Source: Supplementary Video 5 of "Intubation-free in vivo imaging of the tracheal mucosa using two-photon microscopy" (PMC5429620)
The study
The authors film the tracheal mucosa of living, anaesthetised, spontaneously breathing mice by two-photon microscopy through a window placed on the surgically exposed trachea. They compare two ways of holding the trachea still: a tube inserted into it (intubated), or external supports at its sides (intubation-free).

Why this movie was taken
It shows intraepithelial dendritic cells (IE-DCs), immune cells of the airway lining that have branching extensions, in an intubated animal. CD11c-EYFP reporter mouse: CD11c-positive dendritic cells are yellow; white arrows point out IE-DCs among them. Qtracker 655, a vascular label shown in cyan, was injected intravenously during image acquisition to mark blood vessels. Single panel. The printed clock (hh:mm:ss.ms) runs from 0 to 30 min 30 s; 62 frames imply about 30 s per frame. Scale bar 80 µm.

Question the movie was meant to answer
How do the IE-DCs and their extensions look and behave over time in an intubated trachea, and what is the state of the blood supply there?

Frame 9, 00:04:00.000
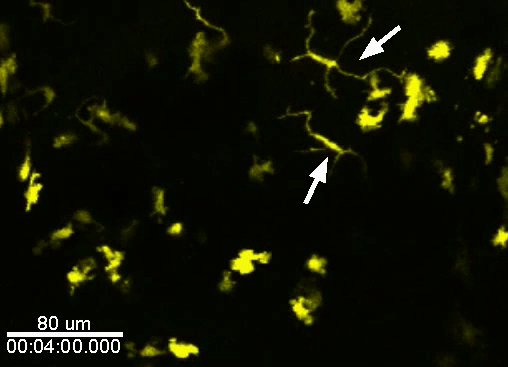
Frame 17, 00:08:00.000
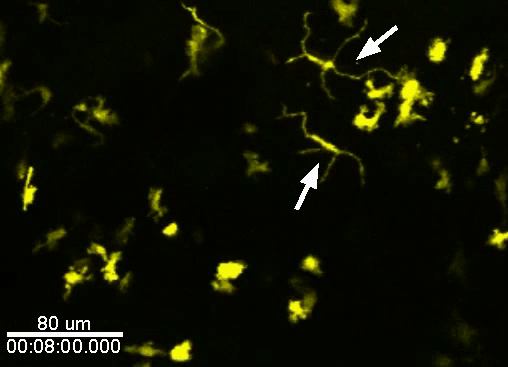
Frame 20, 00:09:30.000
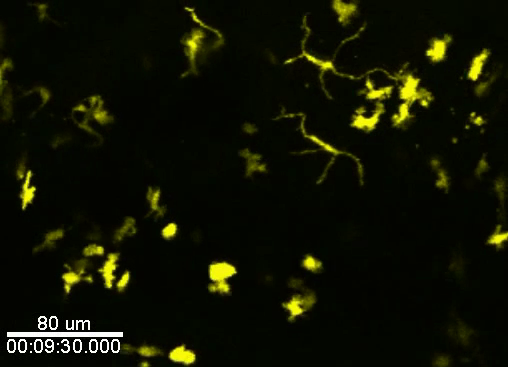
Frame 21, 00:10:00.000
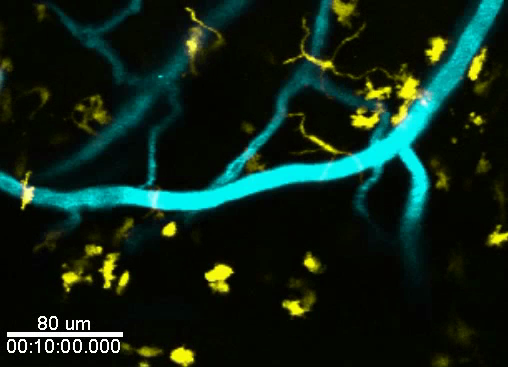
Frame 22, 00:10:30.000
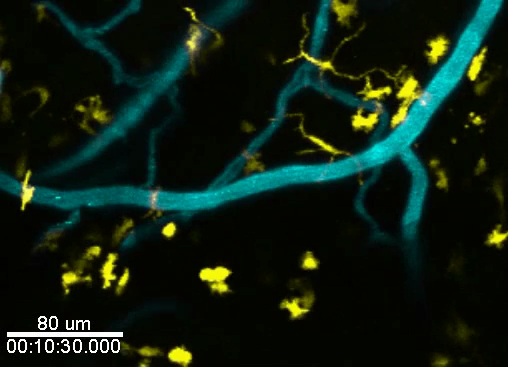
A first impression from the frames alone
The dark space the cup-shaped cell nearly enclosed appears to be the bend of a then-unlabelled vessel. Seen: from about frames 6 to 17 the cell curls until it nearly closes a round dark space. When Qtracker arrives (frame 21 on), a branch runs between the two compact cells and turns down at about the same place relative to the IE-DC process and both cells. The bend shows most clearly from about frame 48 as the lower cell pulls aside. Inference: the earlier curling was probably not failed engulfment but a cell wrapping, or being excluded by, a vessel bend. Established: perivascular macrophages and dendritic cells hug vessels in other tissues. This would make the cell perivascular and explain why the dark space kept its place while the cell reshaped. One projection cannot show wall contact.

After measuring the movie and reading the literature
Cup-shaped immune cell beside a hidden vessel bend
One cup-shaped immune cell in a mouse windpipe lies beside a small vessel bend that dye revealed later, but the hollow of the cup was mostly a dye-free gap about 6 µm deep next to the vessel, and whether the cell touched the vessel cannot be told from this movie.

What cannot be tested comes first: whether this cell touched the vessel. The file is a single projection; the authors recorded 60-plane stacks, but depth is not here. Everything below concerns one cell in one movie.

In the lining of an intubated mouse trachea, a compact CD11c-positive cell forms a cup with a dark hollow. Vessel dye was injected midway. The first reader proposed that the hollow was a bend of the then-unlabelled vessel. The cup is real, and a thin branch does turn down beside it once dye arrives.

I aligned the frames on a dendritic arbor and laid the later vessel outline over the earlier ones; alternative alignments differ by about one pixel vertically. The vessel lane runs between this cell and the one above, at y 101-109. The cup floor sat near y 117-118. The lower half of the dark gap was therefore a dye-free pocket about 6 µm deep beside the vessel, with no vessel pixels, including just after dye arrival. The arm that nearly closed the cup lay over the bend in projection.

The hollow did not keep its place. Between frames 21 and 27 the floor advanced to y 110, stayed at 109-112 to frame 53, about 13 minutes, then fell back to 120. During that plateau the cell edge lay within one pixel of the vessel edge on median across 21 columns, against five pixels before. This suggests a vessel border, but the cause is untested.

Several measurements go against that reading. The cell edge does not follow the vessel edge from column to column (r=0.06). The whole gap is not richer in vessel than nearby dark spots beyond chance (53% against 35%, P=0.36). Across the field, yellow cells neither avoid nor line vessels significantly, although the avoidance test caught planted full avoidance in 10 of 10 trials and half avoidance in 6 of 10. In Video 8, the one testable movie of three opened, a cell curls with no vessel inside, and one arched cell beside a vessel is ambiguous. The advance began at injection, but shape change did not jump.

The source text I read and Figures 1-3 and Supplementary Figure 4 do not describe this cell or vessel contact. Perivascular CD11c cells are known in islets. What remains is one cell beside a vessel bend. The enclosed hollow was probably not the vessel, and coincidence in projection is about as likely as a vessel that shaped the cell.

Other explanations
1) Coincidental overlap in projection, with an ordinary motile cell changing shape: about 45%. For: r=0.06, P=0.36, null field-wide tests, off-vessel hook in Video 8, arm crossing the bend. Against: a 13-min plateau at the vessel edge.
2) The hollow was the unlabelled vessel lumen: about 10%. For: the upper half of the whole gap is vessel. Against: the pocket has 0% vessel pixels and B=2 and 10 in frames 21-22 before yellow fills it.
3) The pocket held another unlabelled cell or matrix: not testable here, no label.
4) Blood in the vessel shading a deeper cell: unlikely; the pocket lies outside the vessel and the arm stays visible across it.
5) Advance triggered by injection at frame 21: timing fits (117 to 114 by frame 22), n=1, and cup shape change does not jump (lag-1 0.15-0.21). Not established.
6) Registration, display or threshold artefact: unlikely for the offset; three thresholds agree and the upper-cell edge is steady.

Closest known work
Nearest opened: PMC6365440 (keyword passages), two-photon intravital islets, perivascular CD11c+ cells with quantified CD11c-vascular contact zones. Same cell-to-vessel relation, with 3D evidence; different organ and disease.
PMC4366375 (keyword passages): live explanted mouse trachea, CD31-marked vessels; mast cells project into vessels, CD11c-YFP DCs probe beneath the epithelium. Same tissue; the passages do not describe DCs cupping vessels.
PMC9560158 (keyword passages): CD11c+ bronchus-associated macrophages in collagen-rich regions near branchpoints; a reminder that compact CD11c+ cells may be macrophages.
PMC12882814 (abstract in search only): perivascular CCR7+ DC clusters in tumours.
Left as new: one tracheal CD11c+ cell filling a pocket up to a vessel bend and leaving, contact unproven.

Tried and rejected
Came out against or null: column-wise match of cell edge to vessel edge (r=0.06); local overlap null (P=0.36 and 0.18); field-wide avoidance and rim tests (six settings). Planted controls show the avoidance test sees full avoidance 10 of 10 and half avoidance 6 of 10, so weak avoidance could be missed; the rim test had no planted control.
Count of other bodies: 4-6 of 13-15 yellow bodies per sampled frame lie within 2 px of the vessel mask with under 15% overlap, and 0-3 overlap it more. This includes the cup cell and branched cells, uses 2D distance, and has no null of its own, so it is not evidence of contact.
Automatic hole segmentation switches between pocket and whole gap, so the column-wise floor trace was used. A burst of shape change at dye arrival was not found. Dye in the pocket was checked in frames 20-24 pixel values.

